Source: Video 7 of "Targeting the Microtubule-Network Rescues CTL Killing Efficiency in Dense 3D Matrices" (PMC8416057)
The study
The authors embed primary human cytotoxic T lymphocytes (CTLs; CD8+ T cells from blood donors, activated with anti-CD3/anti-CD28 beads) in three-dimensional collagen gels of different densities, and study how they migrate and kill target cells there, and what the nucleus and cytoskeleton have to do with it.

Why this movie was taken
It shows two parts of the cytoskeleton together in living CTLs in a 4 mg/ml collagen gel, the middle of the three densities used. No inhibitor is mentioned. CTLs were transfected with EMTP-3×GFP (green, labels microtubules) and LifeAct-mRuby (red, labels F-actin); overlap looks yellow. The nucleus and collagen are not labelled. Light-sheet microscopy, 20× objective, 37°C, one time point about every 6 s. Single panel: a 3D view inside a gridded box. The clock at lower right runs from 0 to about 17 min 22 s, although the caption says 30 min. Scale bar 7 µm.

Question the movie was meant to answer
Where are microtubules and F-actin in a CTL in collagen, and how do their positions change over time as the cell moves or changes shape?

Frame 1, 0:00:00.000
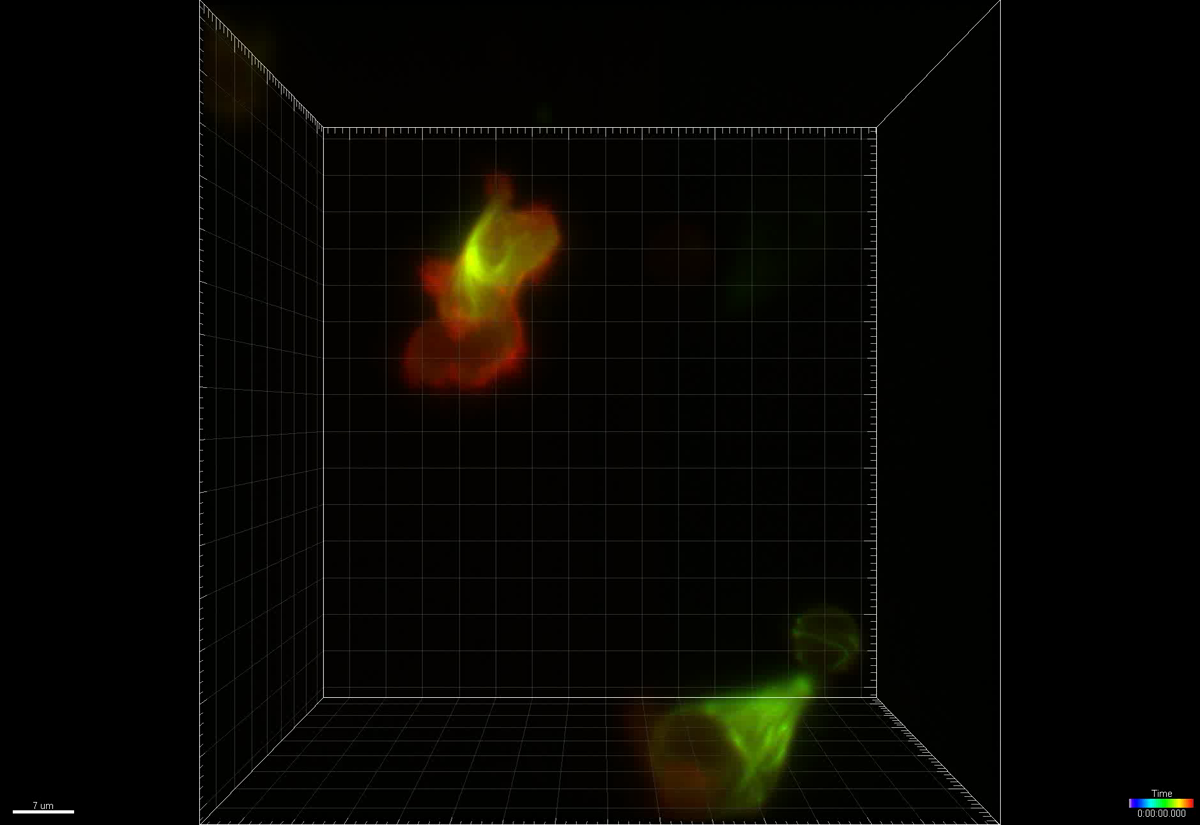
These are activated human CTLs threading through a collagen mesh, where a T cell must squeeze its stiffest part, the nucleus, through gaps between fibres. In migrating T cells generally, cortical actin and myosin drive protrusion and contraction, while microtubules radiate from a centrosome that usually trails behind the nucleus. EMTP-3×GFP and LifeAct-mRuby let the movie test how the two networks are arranged as the cell changes shape.

The upper CTL is already polarised and deformed, about 25 µm long. Its microtubules converge on one bright focus at the side of the cell, probably the centrosome, and bundles curve from there around a dimmer rounded region that is probably the unlabelled nucleus. Beyond a narrowed waist, a broad lobe is rimmed by F-actin and nearly free of microtubules, as expected of an actin-driven protrusion, although a contractile rear is possible until the cell moves. Smaller actin-rich bulges stick out from its side and opposite end.

The lower CTL has much weaker LifeAct signal. Its microtubules sweep past a round void, probably the nucleus, and converge at a tapered tip. Beside the tip, a small sphere holds curved microtubules along its edge; it could be a lobe pushed through a pore or a separate cell.

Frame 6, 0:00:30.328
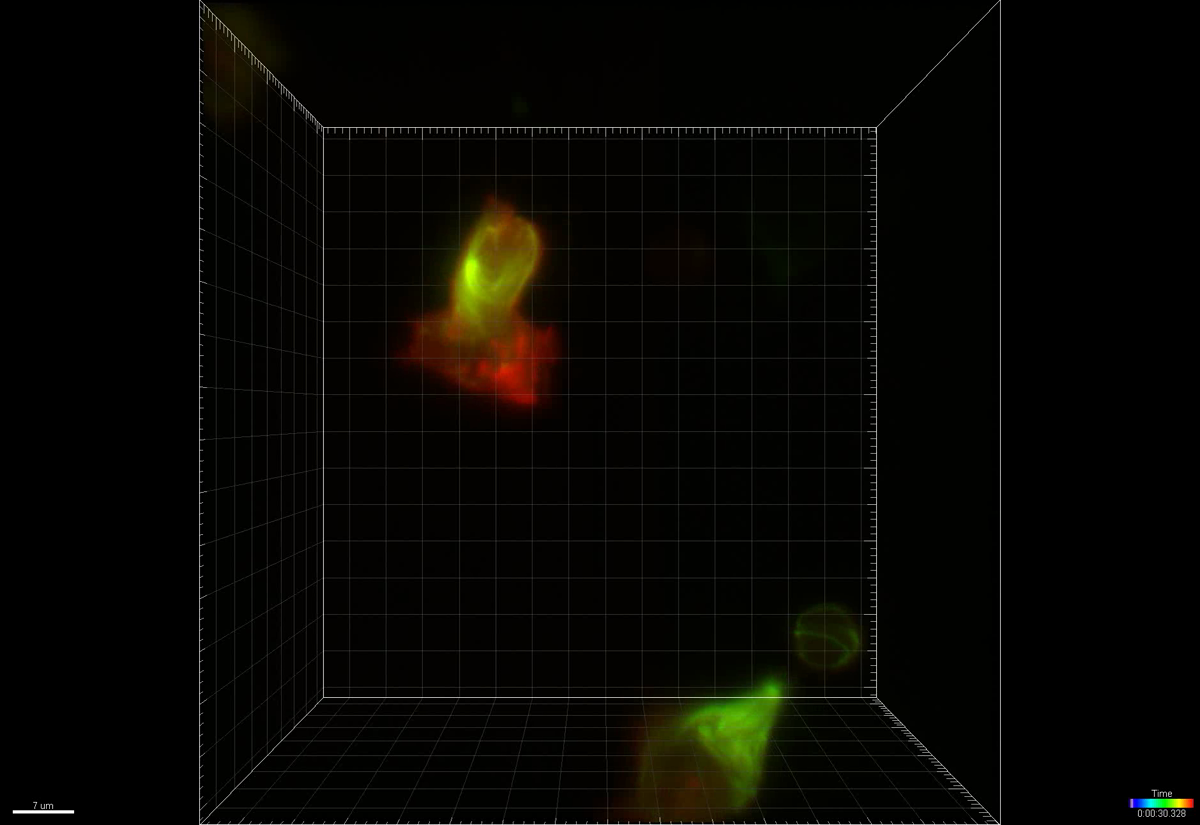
The upper CTL is advancing with its F-actin-rich lobe in front, which settles the earlier doubt: the lobe is a leading protrusion, not a contractile rear. In 30 s its rounded rim becomes angular, with LifeAct-bright patches and pointed corners spreading a few micrometres sideways and almost 2 µm forward. New actin assembly probably drives this, perhaps as ruffles probing gaps between the unlabelled fibres. The side bulge is withdrawn, and the opposite end moves in by 2–3 µm as the cell body narrows, consistent with rear contraction. The probable centrosome shifts about 1.5 µm toward the lobe, and its microtubules still wrap the presumed nucleus, reaching the neck but hardly entering the front.

The lower CTL pulls its tapered tip away from the small sphere, which stays put. The tip is therefore a retracting rear, with microtubules gathered behind the presumed nucleus. The sphere is probably a separate cell or shed fragment, though a thin unseen tether remains possible.

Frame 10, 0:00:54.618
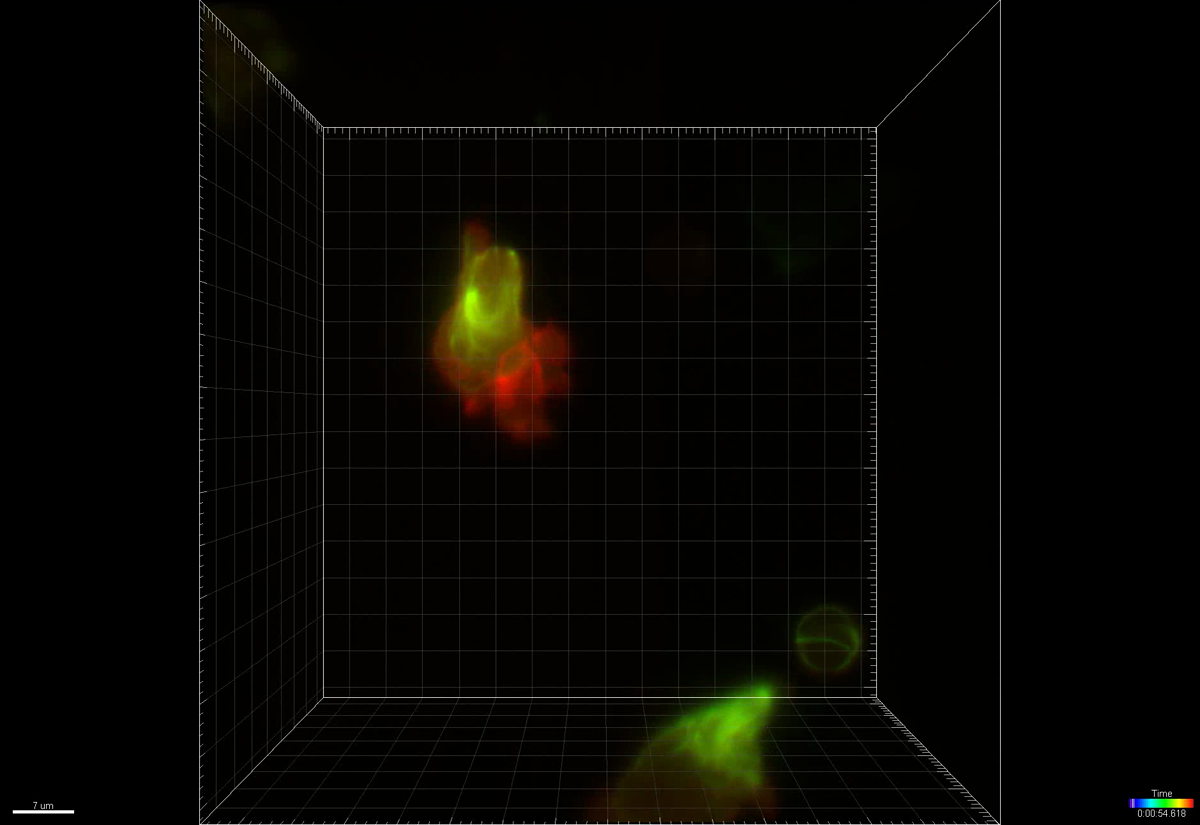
The upper CTL now pulls its body after its front: the leading edge, probable centrosome and rear margin of the microtubule cage all advance about 3–4 µm in 24 s, roughly 8 µm/min. The broad front stops spreading and divides. The pointed wing on the centrosome's side retracts into a smooth, rounded lobe, while the opposite side extends separate LifeAct-bright lobes bordered by curved actin bands. These bands could be ruffle edges, or cortex folded around unseen fibres.

Microtubules now fan from the focus into the rounded lobe but still barely enter the actin-rich lobes, so they seem to follow an established front rather than lead it. The caged rear narrows by about a fifth and the waist fills out, probably as contraction pushes cytoplasm forward. A thin actin-rich tail is left behind. The focus lies beside or slightly ahead of the presumed nucleus, unlike the usual trailing arrangement.

The lower CTL's microtubule-rich rear withdraws about another 1 µm; the sphere remains in place.

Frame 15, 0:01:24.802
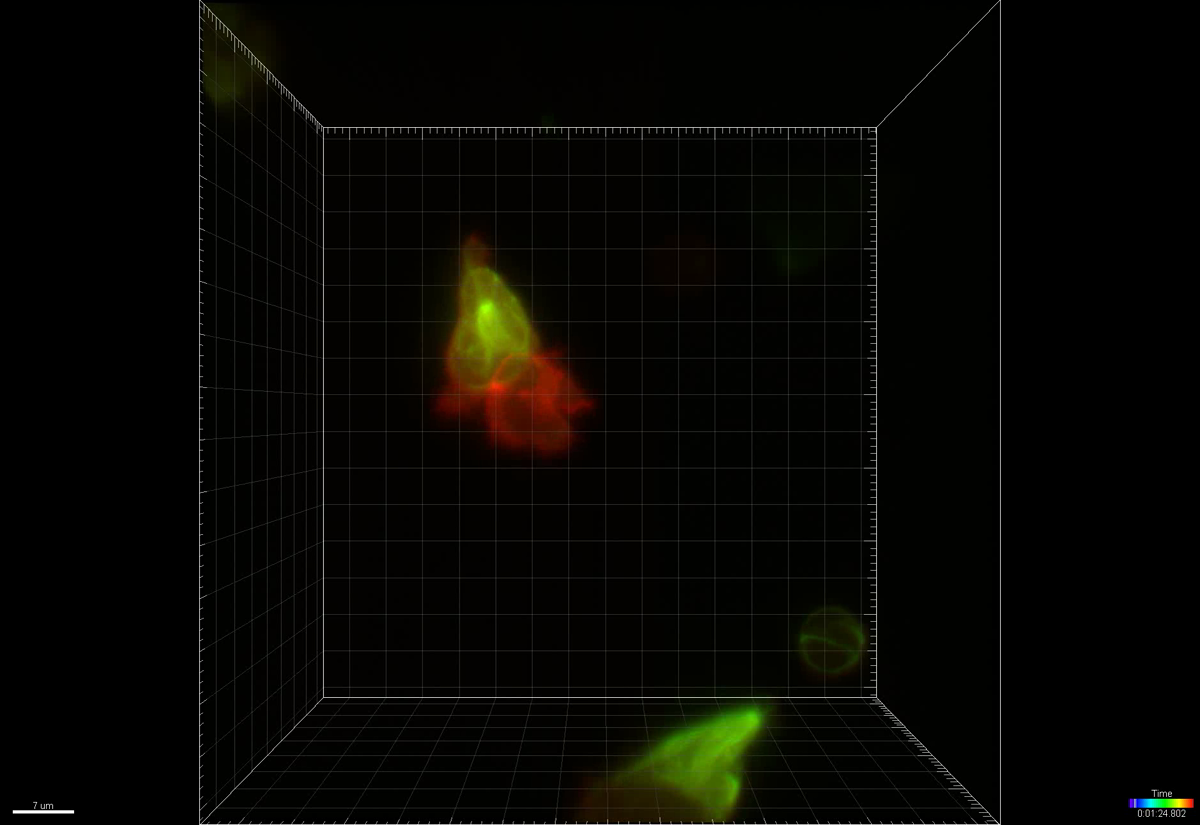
The upper CTL keeps advancing, but at about half its earlier speed, as its body closes in on the neck. Over 30 s the probable centrosome and the rear of the microtubule cage each move about 2.3 µm, while a LifeAct-bright spot at the neck shifts only about 1 µm. The cage's forward boundary barely moves, so the cage shortens into a wedge, narrow behind and broad at the neck. This would fit a contracting rear pushing the nucleus against a tight gap, but neither nucleus nor fibres are visible. An actin ring about 4 µm wide becomes distinct at the neck, then dims; it could be a constriction or a ruffle edge seen face-on.

Ahead of the neck, F-actin reshapes the front: the main lobe broadens, and pointed wings extend on both sides, including where the earlier wing had retracted. Microtubules remain largely excluded from these protrusions.

The lower CTL's rear withdraws roughly another 3 µm from the stationary sphere, making a tether less likely.

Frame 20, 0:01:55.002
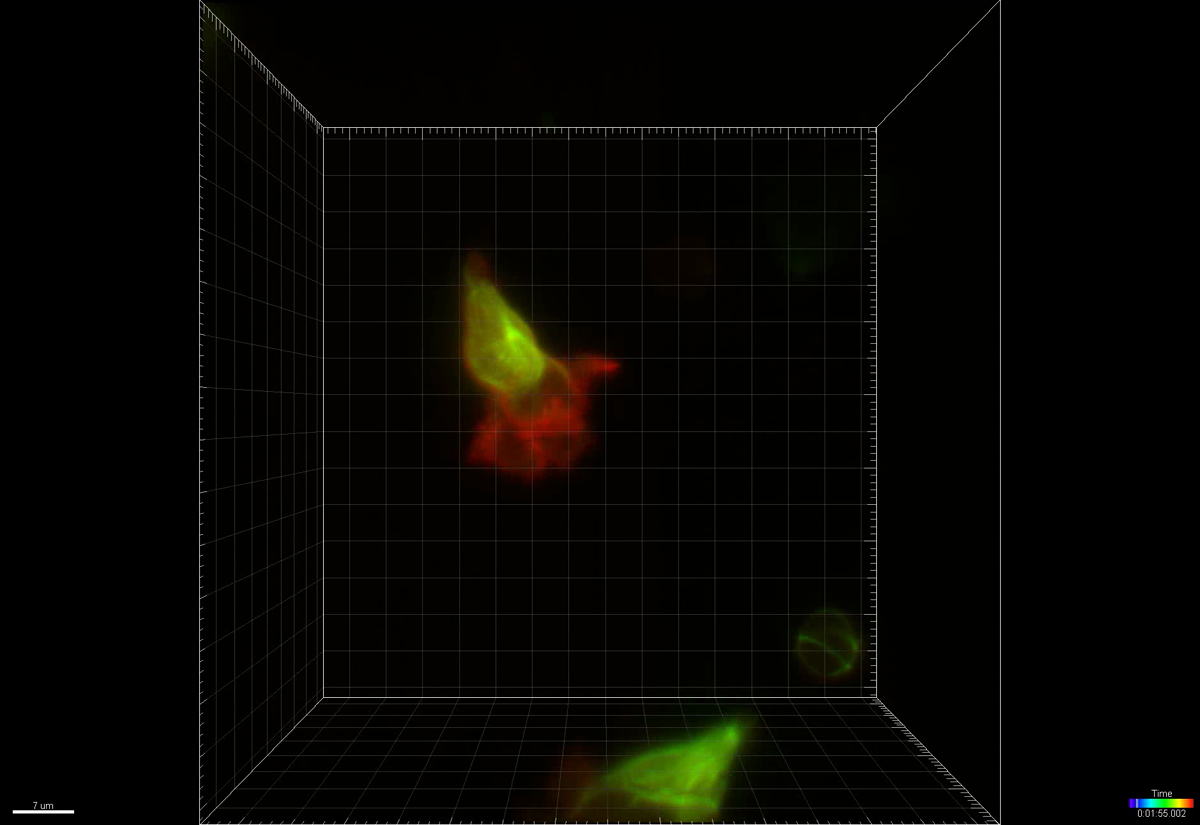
The upper CTL swings its microtubule system toward the side where F-actin builds a new spike, as if preparing to turn. Both earlier pointed wings are gone within about 12 s. A corner of the front then grows into a slender LifeAct-bright spike, its tip advancing roughly 5 µm in 18 s, while lobes at the leading edge spread and push forward 2–3 µm. Such turnover suggests that protrusions are tried and abandoned as the cell explores the mesh.

The probable centrosome hardly moves at first, then accelerates, ending about 4.5 µm further along; the rear of the cage gains only about 2 µm. The focus therefore moves forward within the cell, as the cage narrows and tilts. Faint EMTP signal now enters the neck, but the spike and lobes remain microtubule-poor, supporting actin first, microtubules later. Dynein pulling or rear contraction could move the focus.

The lower CTL's rear withdraws about another 3 µm. Microtubules inside the stationary sphere change course, so it is either remodelling them or rotating.

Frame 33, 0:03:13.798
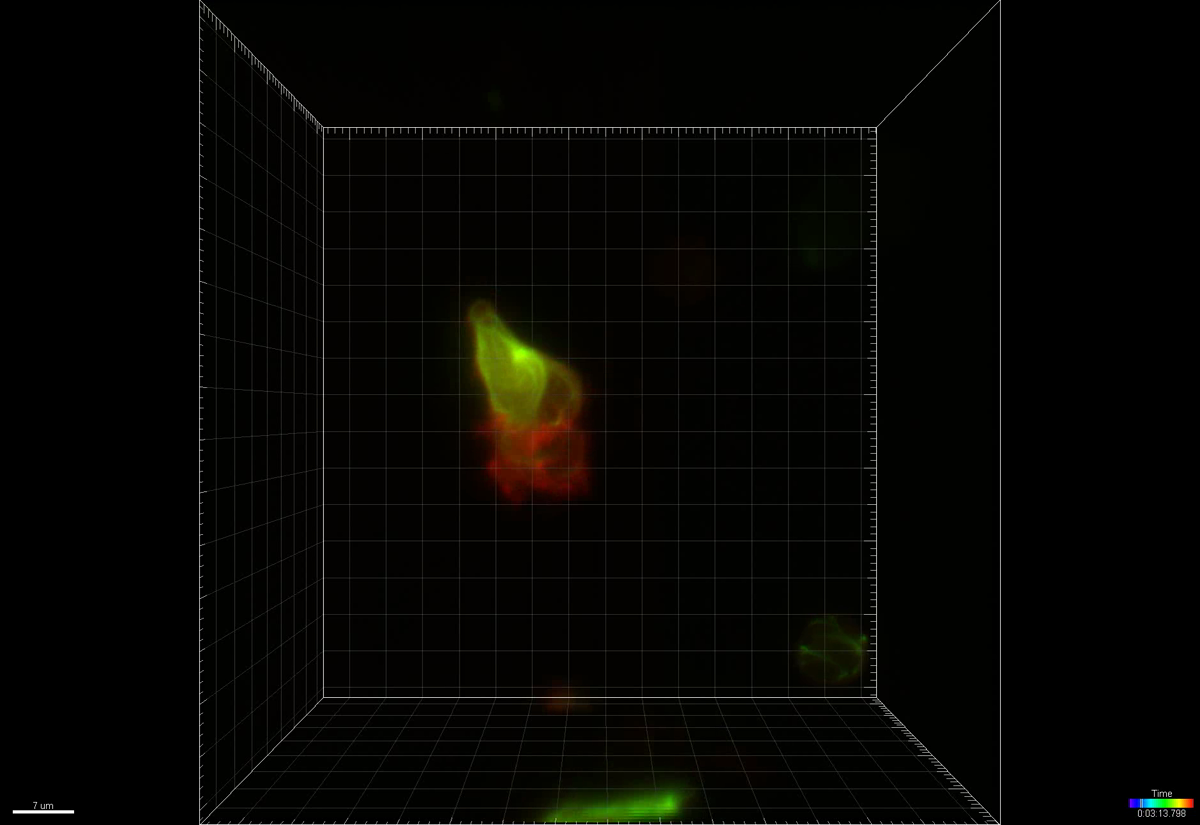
The upper CTL abandons its side excursion and keeps to its original path. The side spike first swells into a blunt, LifeAct-rich lobe and reaches about 3 µm further, then collapses by about 6 µm into a rounded bulge beside the neck. The main front meanwhile tapers, then widens again with a ragged, ruffling edge, ending 2–3 µm ahead. The two protrusions probably competed for actin and membrane, or the side path was blocked.

The probable centrosome follows the competition: it moves almost 3 µm toward the side lobe until that lobe is fully out, then swings back about 1.5 µm as it collapses. EMTP-labelled filaments now curve along the bulge's edge, appearing as the side protrusion retracts, so microtubules occupy the space near its base but never reach its tip.

The rear withdraws 4 µm early, then slows, while the microtubule cage pushes some 3 µm into the neck. The presumed nucleus may thus be starting to pass the focus.

The lower CTL is leaving the imaged volume, so its flattening is not a real shape change. The almost stationary sphere's microtubules rearrange again.

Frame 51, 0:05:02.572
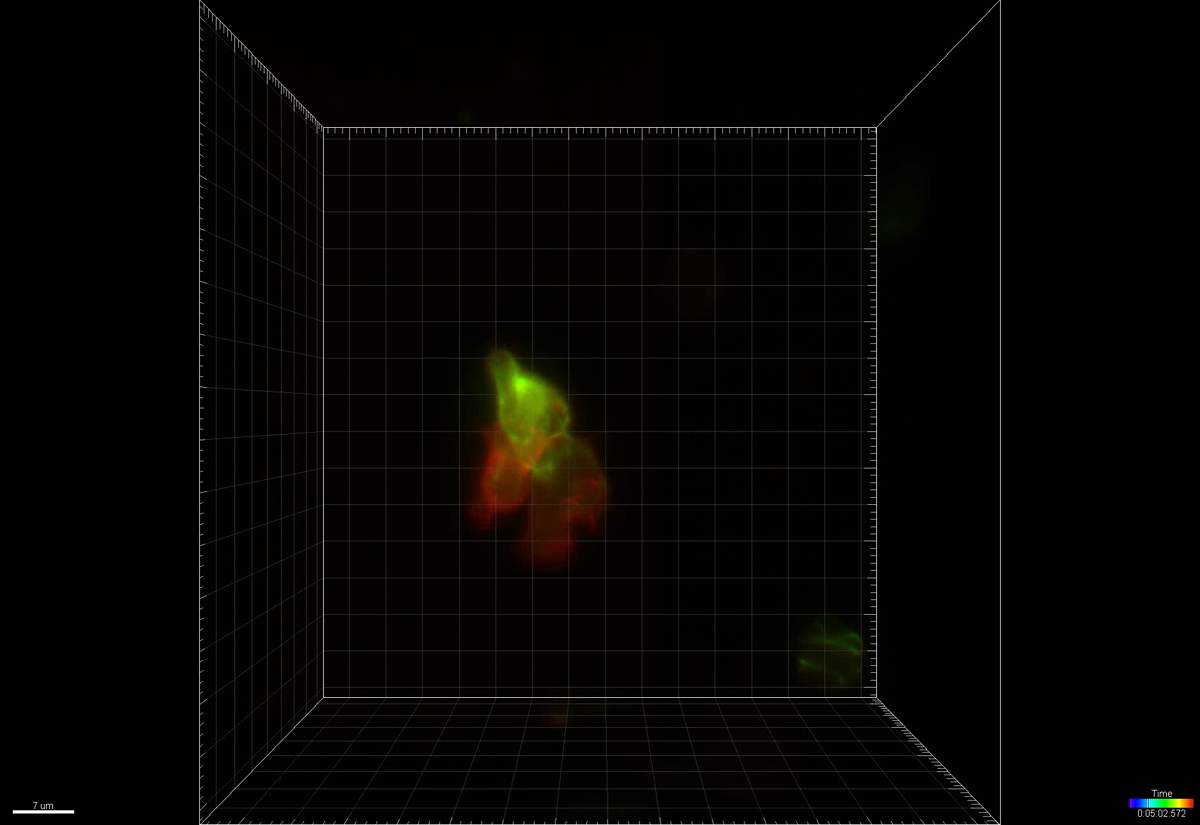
The upper CTL drives its front forward and splits it, while its microtubule-caged body lags. For about 40 s the leading edge gains nothing and spreads sideways; a cleft then separates a narrow, LifeAct-bright lobe from a broader one. The broad lobe pushes out a blunt finger, advancing almost 3 µm in the last 18 s. The front probably divided around an unseen fibre.

The front gains about 7 µm overall, the cage's forward boundary only 2–3 µm, as expected if the presumed nucleus limits passage. The rear closes in steadily by about 6 µm and the probable centrosome by 3–4 µm, so the focus now sits near the rear of the cage. The cage does not lengthen ahead of the focus, weakening my suggestion that the nucleus was passing it.

EMTP-labelled filaments now reach the fork and the broad lobe's base, but not its tip. They could stabilise this path, or merely occupy newly opened space.

The lower CTL has left the imaged volume; the sphere's microtubules rearrange into arcs.

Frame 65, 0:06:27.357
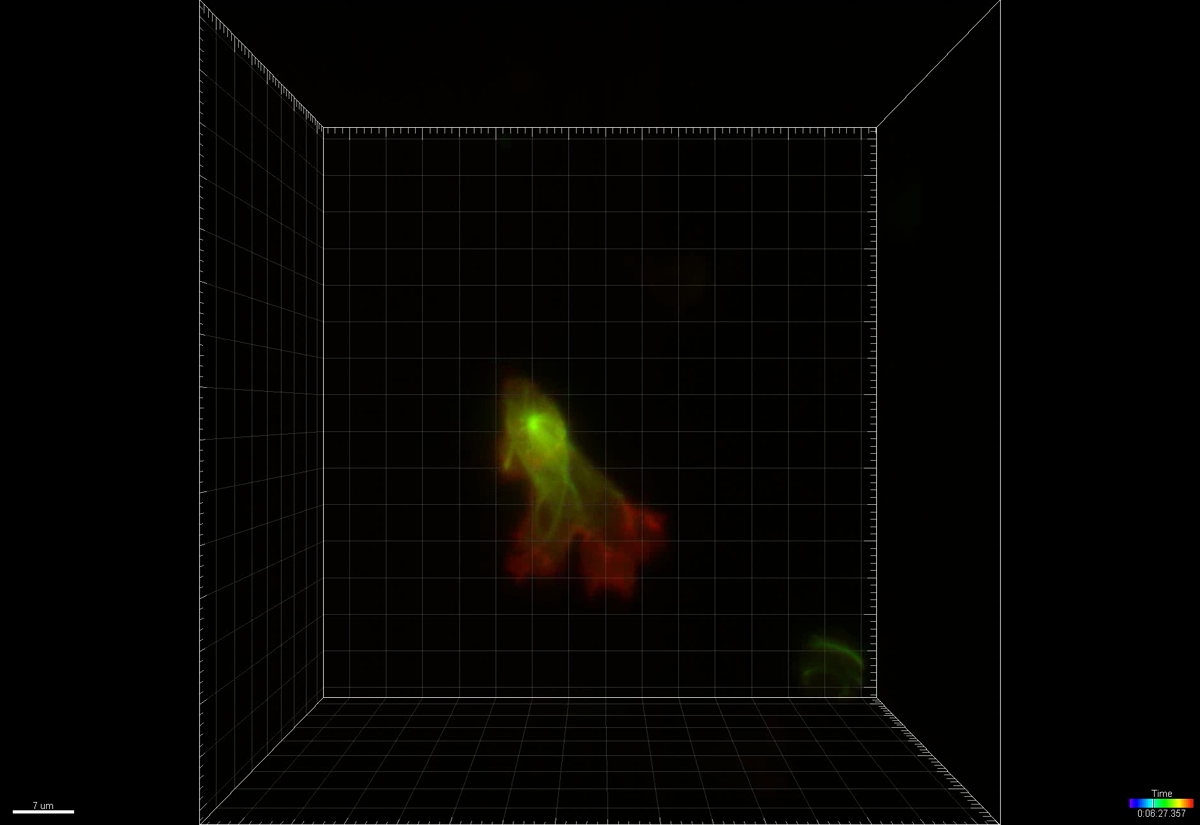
The upper CTL resolves its fork by withdrawing the narrow lobe and committing to the broad one. Over about 40 s the narrow lobe shortens by some 6 µm into a rounded bulge outlined by EMTP, then to a thin remnant beside the body. Meanwhile the broad lobe swings about 6 µm sideways and splits again around a new cleft, perhaps another fibre.

Microtubules now extend as long bundles from the focus through the neck to the cleft and into one new lobe, while ragged F-actin-rich margins remain largely free of them. The branch that already held microtubules at its base survived, consistent with stabilisation, but the bulge retracted despite its EMTP outline, so microtubules alone do not protect a branch. In other amoeboid cells, microtubule loss releases GEF-H1 and activates RhoA-driven retraction; that is untested here.

The probable centrosome gains under 1 µm initially, then almost 4 µm as the bulge collapses and the rear follows. Cytoplasm, and possibly the nucleus, may now be feeding into the chosen path. The sphere again rearranges its arcs.

